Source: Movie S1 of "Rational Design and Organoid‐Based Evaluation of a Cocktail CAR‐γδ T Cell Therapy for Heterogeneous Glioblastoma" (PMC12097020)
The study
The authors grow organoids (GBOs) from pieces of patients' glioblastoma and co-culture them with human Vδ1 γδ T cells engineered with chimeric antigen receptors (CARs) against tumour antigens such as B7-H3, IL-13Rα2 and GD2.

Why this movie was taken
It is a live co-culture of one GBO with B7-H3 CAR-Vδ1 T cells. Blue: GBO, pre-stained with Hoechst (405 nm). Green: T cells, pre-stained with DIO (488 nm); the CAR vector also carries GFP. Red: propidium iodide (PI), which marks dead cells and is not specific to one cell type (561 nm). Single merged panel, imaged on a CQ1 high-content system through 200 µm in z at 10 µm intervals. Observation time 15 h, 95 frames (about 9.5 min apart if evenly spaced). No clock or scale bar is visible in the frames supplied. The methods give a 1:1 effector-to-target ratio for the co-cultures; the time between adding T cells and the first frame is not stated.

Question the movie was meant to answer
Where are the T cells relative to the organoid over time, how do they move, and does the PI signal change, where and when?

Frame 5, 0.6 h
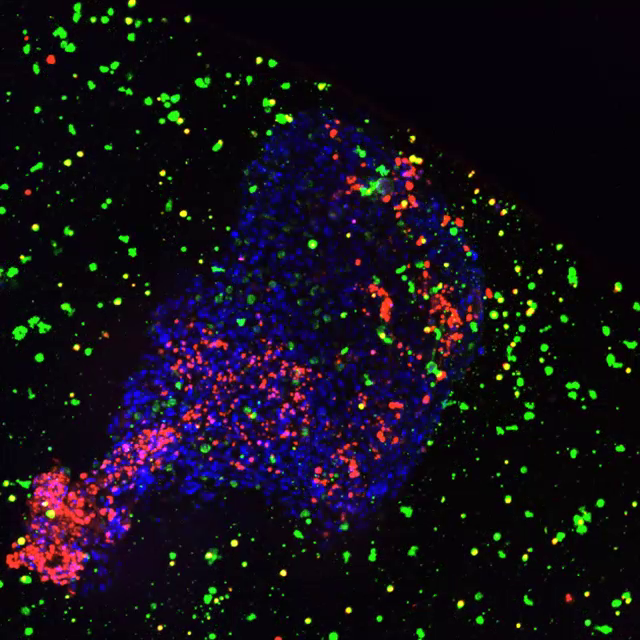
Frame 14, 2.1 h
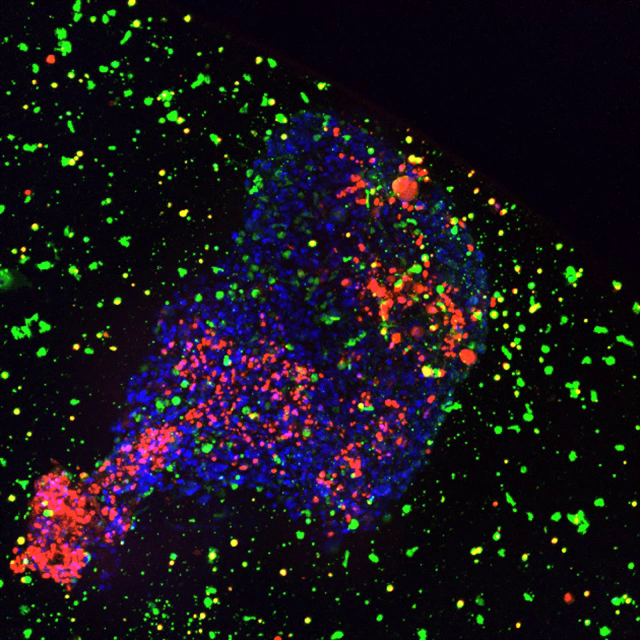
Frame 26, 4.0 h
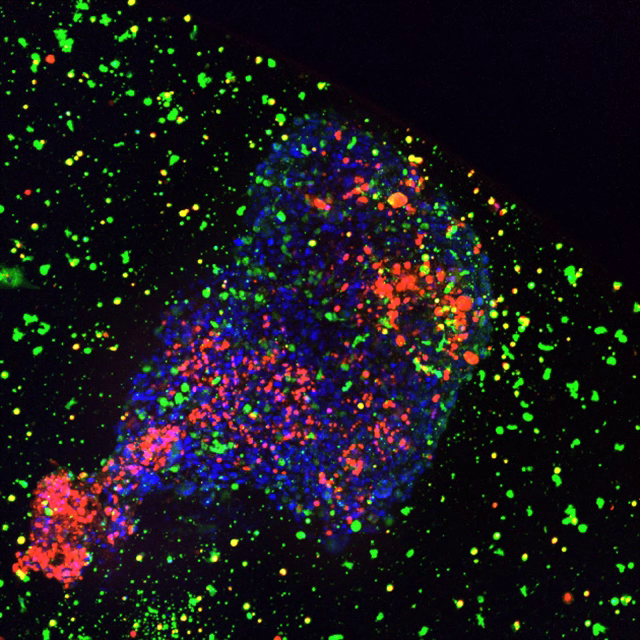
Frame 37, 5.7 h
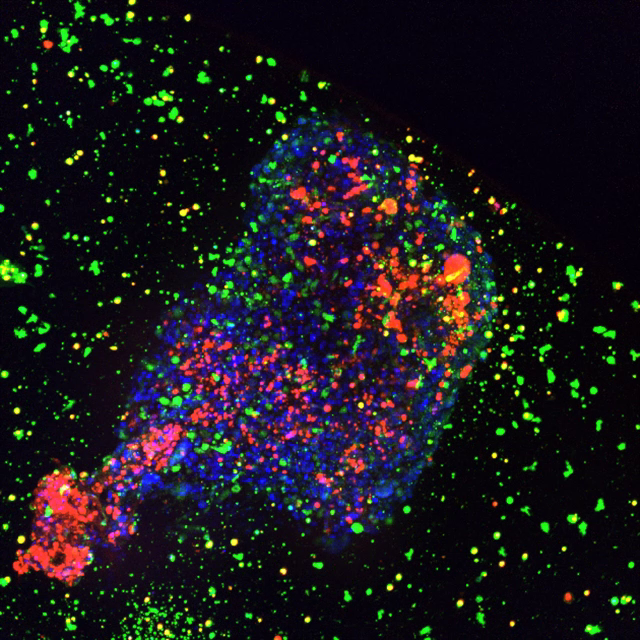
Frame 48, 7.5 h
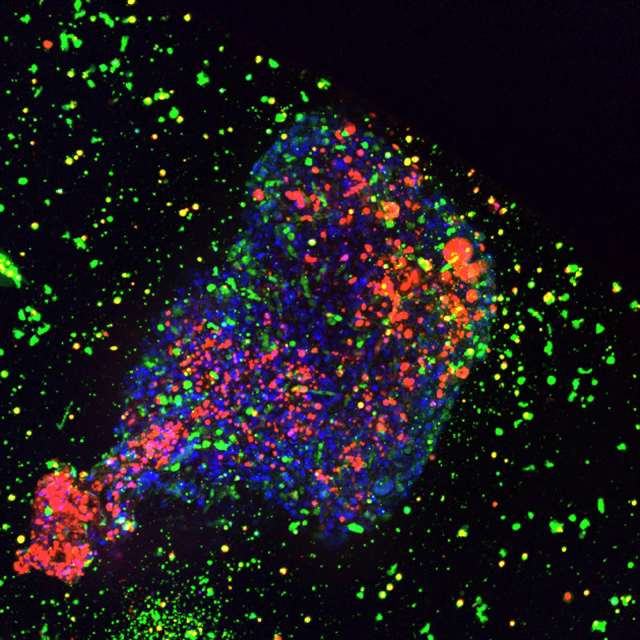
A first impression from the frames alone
Two kinds of PI-positive body: Hoechst-bearing in the early-dead tissue, Hoechst-poor and DiO/GFP-mixed in the killing zone. Seen: PI in the narrow lobe and adjoining tissue overlies clear Hoechst signal throughout. PI bodies in the marginal patch show little Hoechst, and from about 4 h they are increasingly mixed with DiO/GFP. Several later upper-lobe bodies look more Hoechst-bearing. Background: only the organoid was pre-stained with Hoechst; the T cells carry DiO and GFP. Inference: part of the supposed killing zone may be dead effectors, or tumour cells covered by T-cell membrane, so local PI gain could overstate tumour killing. Alternatives are PI displacing or quenching Hoechst, weak Hoechst staining there, and overlap at different depths.

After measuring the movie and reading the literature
Blue-poor dead cells mostly reflect uneven staining
In this one movie, dead bodies at the organoid's right edge carry less blue nuclear dye than dead bodies elsewhere, but that tissue was already pale before most of them died and most (about 70-85%) lack the green of T cells, so the contrast does not show two kinds of dead cell.

The test that would settle this, staining or raw z-stacks, cannot be run; there is one movie, one organoid and no control.

The basic contrast is real. Using a blue-to-red ratio below 0.25 as Hoechst-poor, 23 of 34 PI bodies in the margin qualify at frame 5 and 44 of 81 at frame 95, against 1 of 76 and 5 of 107 in the tissue beside the lobe.

It is not evidence for two kinds of dead cell. The margin was already the palest tissue in frame 1, and all five regions rank the same for early tissue blue and for blue in their PI bodies. Object by object, blue follows neighbouring Hoechst, and a single distribution fits best in five of five frames. Stain alone is not enough, however. At matched local Hoechst, marginal bodies are still bluer-poor (49, against 64 in the upper lobe and 77-91 in lobe and adjoining tissue), and regression leaves a deficit in three of five frames. Depth, cell type or dye loss are untested causes. The lobe itself loses blue while PI rises, which fits dye displacement or leakage but does not prove either.

The green claim is half right. Dim green over marginal PI rises from about 4 h; T-cell-bright green does not, and dim green also rises over PI elsewhere. PI's display colour contains green.

Dead effectors are a minority at most by this label. T-cell-level green occurs in 7/34, 18/58, 14/70 and 13/81 marginal bodies, against 54/59 to 77/86 in the medium. New marginal bodies are green more often than chance, 11 of 45 against 7-10%, so some overlay or T-cell death is present; upper-lobe onsets are greener still, 23 of 55. A T cell that lost both labels would be missed.

Nor does the movie show that T-cell contact causes the marginal deaths: bright green lay within 12 px beforehand at 25 of 45 onsets, exactly as at random positions. Two giant bodies form beside T cells and swell within one to three frames, and 4 of 6 large bodies had green nearby. That is seen; cause and cell identity are not. The blue puncta in one forming balloon are no brighter than its surroundings.

The paper (Figures 5, 6, 7) reports killing percentages without this classification; supplementary images could not be opened. Nearest outside result opened is PMC4011687, where effector death accompanies target death. The general caution that PI may count T cells stands; its size here is not established.

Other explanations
1. Dead T cells are the majority of the marginal patch: about 10%. For: G/R>0.6 in 7/34 to 18/58 marginal bodies; 11/45 onsets green v 7-10% random. Against: the remaining 69-84% of bodies lack that green, while 89-95% in medium have it; green at the exact site before onset is 0.20 v 0.17 random. A corpse that lost DiO and GFP would be missed. A minority (perhaps 10-30%) is likely; live T cells lying over corpses also count in that figure.
2. T-cell membrane on tumour corpses as main source of dim green: about 15%. For: strongest at the rim. Against: dim green in PI pixels also rises in adjoining tissue (63 to 77), low-right (61 to 83) and lobe (60 to 71). Not separable without z.
3. PI displacement or quenching as sole cause: about 10%; as contributor, likely. For: lobe blue falls as PI rises. Against: margin was pale before; in adjoining tissue fixed new-PI pixels go 104 to 109 uncorrected, a loss only if channels were added.
4. Depth, projection or different cell type explaining the extra margin deficit: about 40%, untestable here.
5. Swelling diluting dye: about 15%. For: a few giant bodies. Against: small and large marginal bodies alike (0.22 v 0.20 at frame 5; 0.26 v 0.24 at frame 95).

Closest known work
Nearest opened: PMC12097020 (source), same movie and dyes; it does not classify PI bodies by Hoechst or DiO. What is left as new is only the measured contrast, and its cause is unresolved.
PMC4011687 (opened, passages): CTL with primary skin cells; a movie legend says effector death appears to accompany target death. Same: a death signal can include effectors. Differs: caspase-3 dye, 2D, no Hoechst comparison.
PMC13563877 (opened; keyword search without match): label-free CAR T-organoid monitoring, same kind of assay.
PMC11211258 (opened, passages; review): CAR T granzyme B can cause GSDME-dependent swelling and rupture, resembling the balloon; no organoid imaging in the passages.
PMC12182582 (opened, passages): human glioblastoma lines resist GSDME pyroptosis, against that label.
PMC6482146 (abstract only): in bacterial biofilms PI overstates death through extracellular nucleic acids; general caution only.
My ten searches found no paper on Hoechst-poor v Hoechst-bearing PI bodies in CAR T-organoid culture and none measuring PI's effect on Hoechst.

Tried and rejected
Two classes by mixture: one component preferred in 5 of 5 frames. Excess T cells near marginal onsets: 25/45 v 57% random, none. Size dilution: no size effect on blue in margin. Persistence of yellow to tell live overlay from corpses: 6-frame persistence 0.50-0.74 in margin v 0.82-0.94 for red, but medium yellow is 0.67-0.75, so the test fails its control. Bleaching of the lobe: blue rises in the other regions. Blue puncta as proof that the (455,272) balloon was an organoid cell: its brightest blue (p97 133-157 at frames 24-27) is no higher than its surroundings (138-187), so they may be overlap. Green persistence on that balloon: green is seen across it in the sampled frames, but the same T cell was not tracked.

